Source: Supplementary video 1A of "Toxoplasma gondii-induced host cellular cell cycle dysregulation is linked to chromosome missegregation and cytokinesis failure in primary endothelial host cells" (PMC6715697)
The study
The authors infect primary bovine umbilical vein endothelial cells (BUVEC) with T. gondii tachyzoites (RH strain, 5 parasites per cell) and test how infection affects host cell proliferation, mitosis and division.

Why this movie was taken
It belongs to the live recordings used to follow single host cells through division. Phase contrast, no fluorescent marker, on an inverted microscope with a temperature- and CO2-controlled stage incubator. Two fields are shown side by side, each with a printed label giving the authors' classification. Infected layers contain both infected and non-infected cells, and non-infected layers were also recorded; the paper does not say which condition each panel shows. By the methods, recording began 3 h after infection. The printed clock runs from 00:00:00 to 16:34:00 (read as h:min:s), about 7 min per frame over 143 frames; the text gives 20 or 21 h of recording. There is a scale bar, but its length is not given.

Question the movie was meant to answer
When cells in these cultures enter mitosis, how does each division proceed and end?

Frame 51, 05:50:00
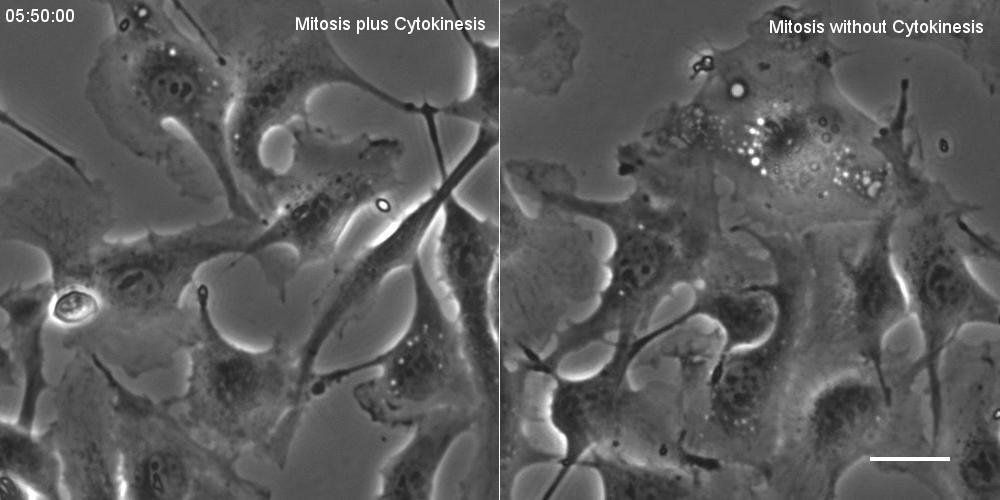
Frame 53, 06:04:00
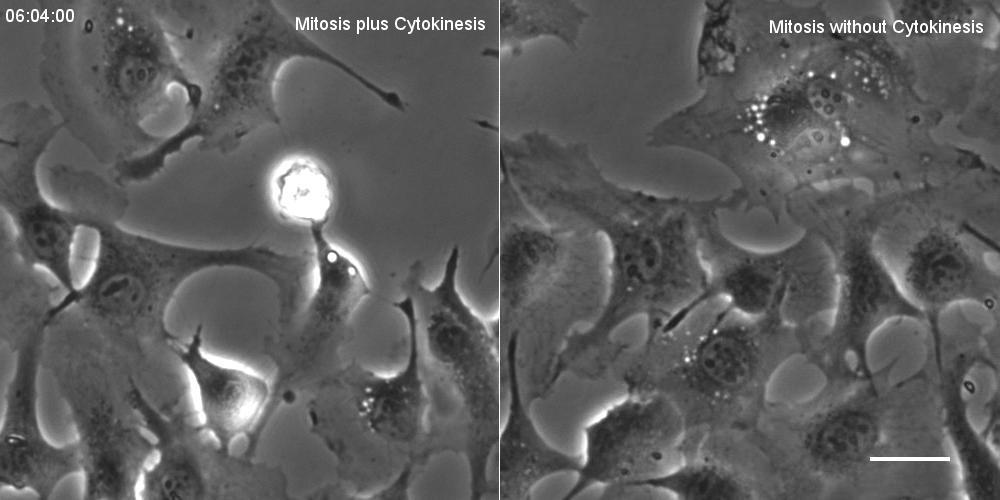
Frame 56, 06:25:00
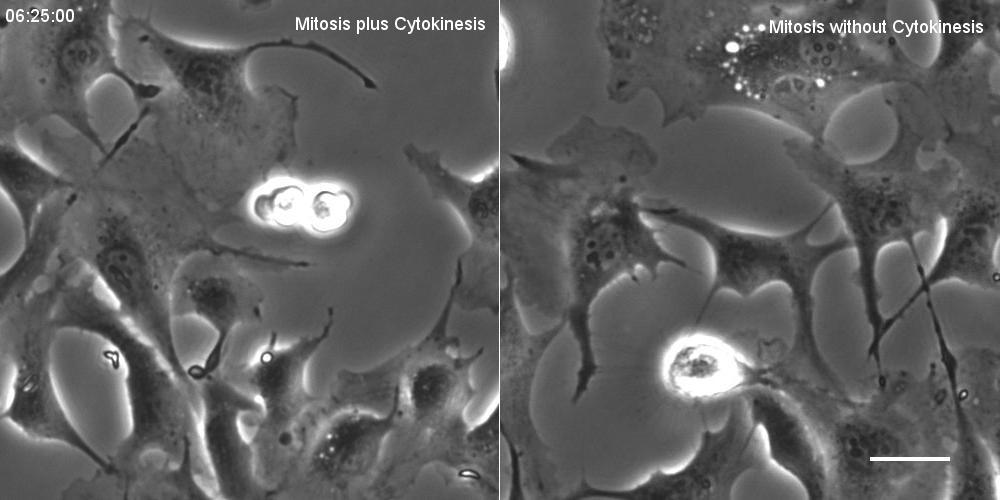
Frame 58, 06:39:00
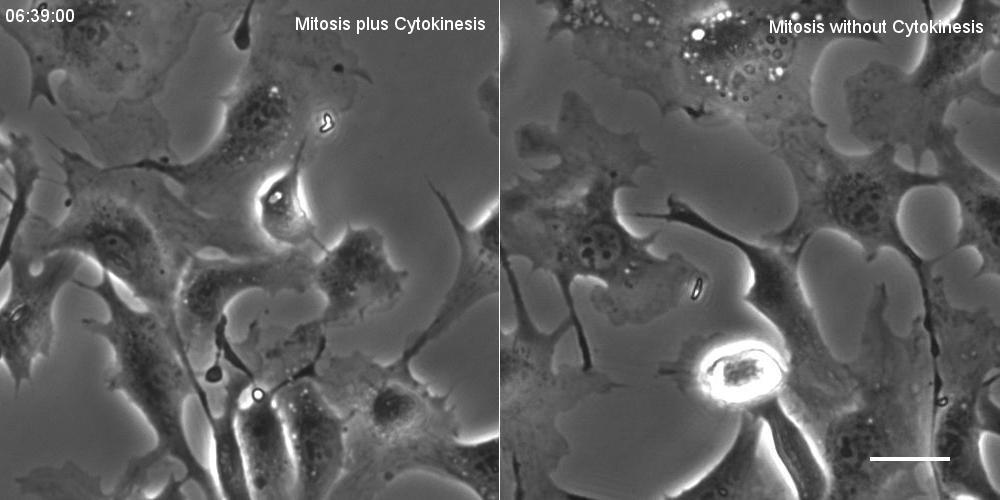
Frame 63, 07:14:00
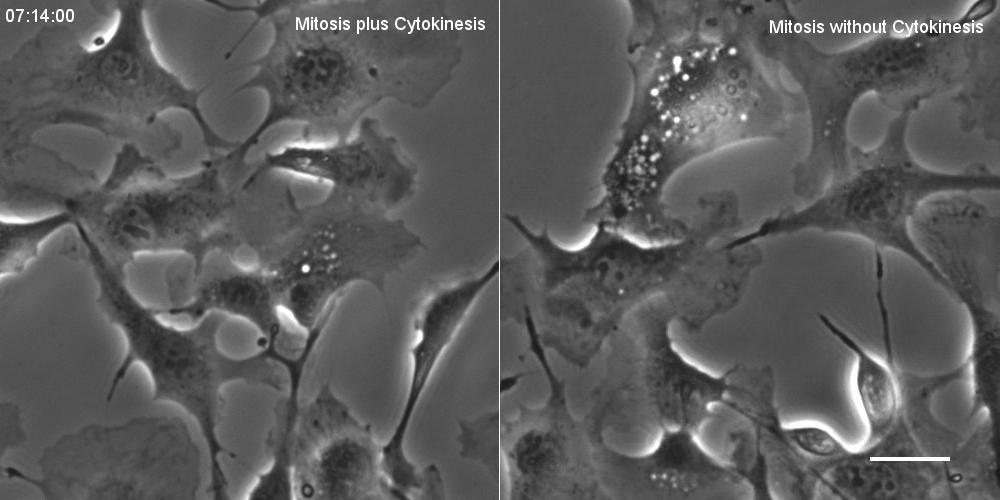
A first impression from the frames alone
The 06:46 division has an unusually broad, multi-strand connection and untraced daughters, making it the best candidate for a late cytokinesis failure. Seen: the cell is rounded at frames 56-58. At frame 61 its daughters are joined by a streaked band with parallel dark strands, unlike the single thin beaded strand of other pairs. Strands are still present at frames 63-65, then crowding hides the outcome. The event is nearly central in the crop, as is the division in the other panel at about the same time (frames 53-58), so the authors may have chosen this pair for the comparison. Inference: the furrow may have ingressed without sealing, with cytoplasm rejoining later. Overlapping processes would look similar. This would reconcile the label with a visible furrow.

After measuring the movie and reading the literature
A suspected failed cell division looks complete
In a film panel labelled as showing cells that fail to split, one cell suspected of a late failure pinches in two on time, its streaky link lasts about 14 minutes, and one of its two daughters is then followed as a separate cell with a single nucleus until it nears the edge of the picture.

The claim to test was that a cell dividing at 06:46, in the panel labelled 'Mitosis without Cytokinesis', starts to split and then fails. What can be followed speaks against it, with two limits: phase contrast cannot show the final cut, and both daughters leave the picture within about 80 minutes.

The division starts normally. The cell is flat at frame 55, round for three frames and deeply furrowed at frame 59. A division in the non-infected panel has the same timing.

The first reader was right that the link looks odd. At frames 60 and 61 it is a wide band with three, then two, parallel dark lines; by frame 62 it is a single trough. Three clean profiles from two other divisions are single, but only one of them is the same age. So this bridge was briefly broad; how unusual that is cannot be said. In HeLa cells young bridges also begin with a broad microtubule bundle that thins, and the paper's own control telophase shows parallel tubulin bundles. What the lines are in this cell is untested.

Much of the later complexity comes from a third cell. It lies just below the band at frame 60, slides across it at frame 61, and trails tails through the gap. The strands at frames 63-65 cannot be read as a persisting bridge.

The daughters can be followed further than reported. The left one, marked by bright granules, moves down and out at about frame 65. The right one shows one nucleus in 6 of 6 frames from 65 to 70, with open substrate beside it at frames 67-68. One measurement runs the other way: the separation of the nuclei falls from 148 px at frame 61 to 119 px at frame 64, and to about 60 px at frame 65. At that closest point a bright edge still divides the two cells, so they came near without visibly merging. Rejoining outside the crop is not tested.

The label does not depend on this cell. The supplement says the right panel is infected and names no cell. In that panel 6 of 6 divisions judged gave two bodies, over short follow-up. The obvious binucleate cell has two nuclei from frame 1. That the label describes the condition is inference. Video 1B shows an abnormal mitosis of another kind.

The paper's failure rate is neither supported nor contradicted by this one event. The finding is a passing bridge shape, wrongly suspected of being a failure.

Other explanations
1. Late regression into one binucleate cell (about 5%). For: the panel label; broad link; falling separation; the paper's 14.5% failure in infected cells. Against: bright edge between the daughters at f65 and one nucleus in the right daughter in 6 of 6 frames f65-70. Two nuclei in one cell are plainly visible in the vacuolated cell of the same panel, so the view can show binucleation. Rejoining after about f70, outside the crop, is not tested.
2. Long-lived uncut bridge without merging (about 7%). For: thin beaded strands remain near the right daughter at f64-69. Against: some run to the neighbour; threads also persist in an ordinary pair (right panel f112-113). Not excluded.
3. The band is only overlapping processes, no bridge (about 3%). Against: at f60 the neighbour's body lies below the band with a bright edge between them while the strands are already in the band.
4. The authors chose this central cell as their failure: not testable; no legend marks a cell. In the right panel 6 of 6 divisions judged (f1, f59, f75, f77, f109, f138) gave two bodies. Caveats: the f1 cell is already in division when the file starts, the f138 pair is at the panel edge, follow-up is about 5 frames, and other roundings cut by the edge were not judged.

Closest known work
Nearest, opened: PMC6715697 (source). Same cells and movie; reports failure as percentages, with fixed late-telophase examples; does not describe this event. Nothing new is left once the event reads as a completed furrowing.
PMC3909275 (opened at passages): in HeLa cells the bridge's microtubule bundle starts wide and thins as cytokinesis proceeds. Same: a broad young bridge that narrows. Differs: fluorescent markers, other cells, no infection.
PMC10996137 (opened at passages): same group, several cell types, cytokinesis failure after infection; by its abstract mitosis and cytokinesis were tracked by immunofluorescence.
PMC7366594 (opened at passages): Besnoitia in the same endothelial cells, no cytokinesis alteration.
PMC5192180 (abstract only): abscission-checkpoint failure with incomplete abscission and a binucleate outcome, the route the first reader imagined.
PMC5823655 (abstract only): tension-driven abscission in fibroblasts.

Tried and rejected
Bridge profiles across other divisions: most lines crossed halos or bodies, leaving 3 usable profiles from 2 divisions.
My earlier statement that the daughters do not approach was wrong: separation falls after f61; corrected here.
Free-substrate mask: also marks thin lamellae at f63-66, so used only for the smooth gap at f67-68.
Bright-area detector: also fires on the vacuolated cell's glare at f90-96; discarded by eye.
Re-identifying the left daughter as a granular cell entering from the left at about f70-71: possible, unprovable, not used.
Cannot be run: membrane or H2B reporter, the original uncropped file, a parasite marker. Micrometres not used, as this movie's bar is unlabelled.

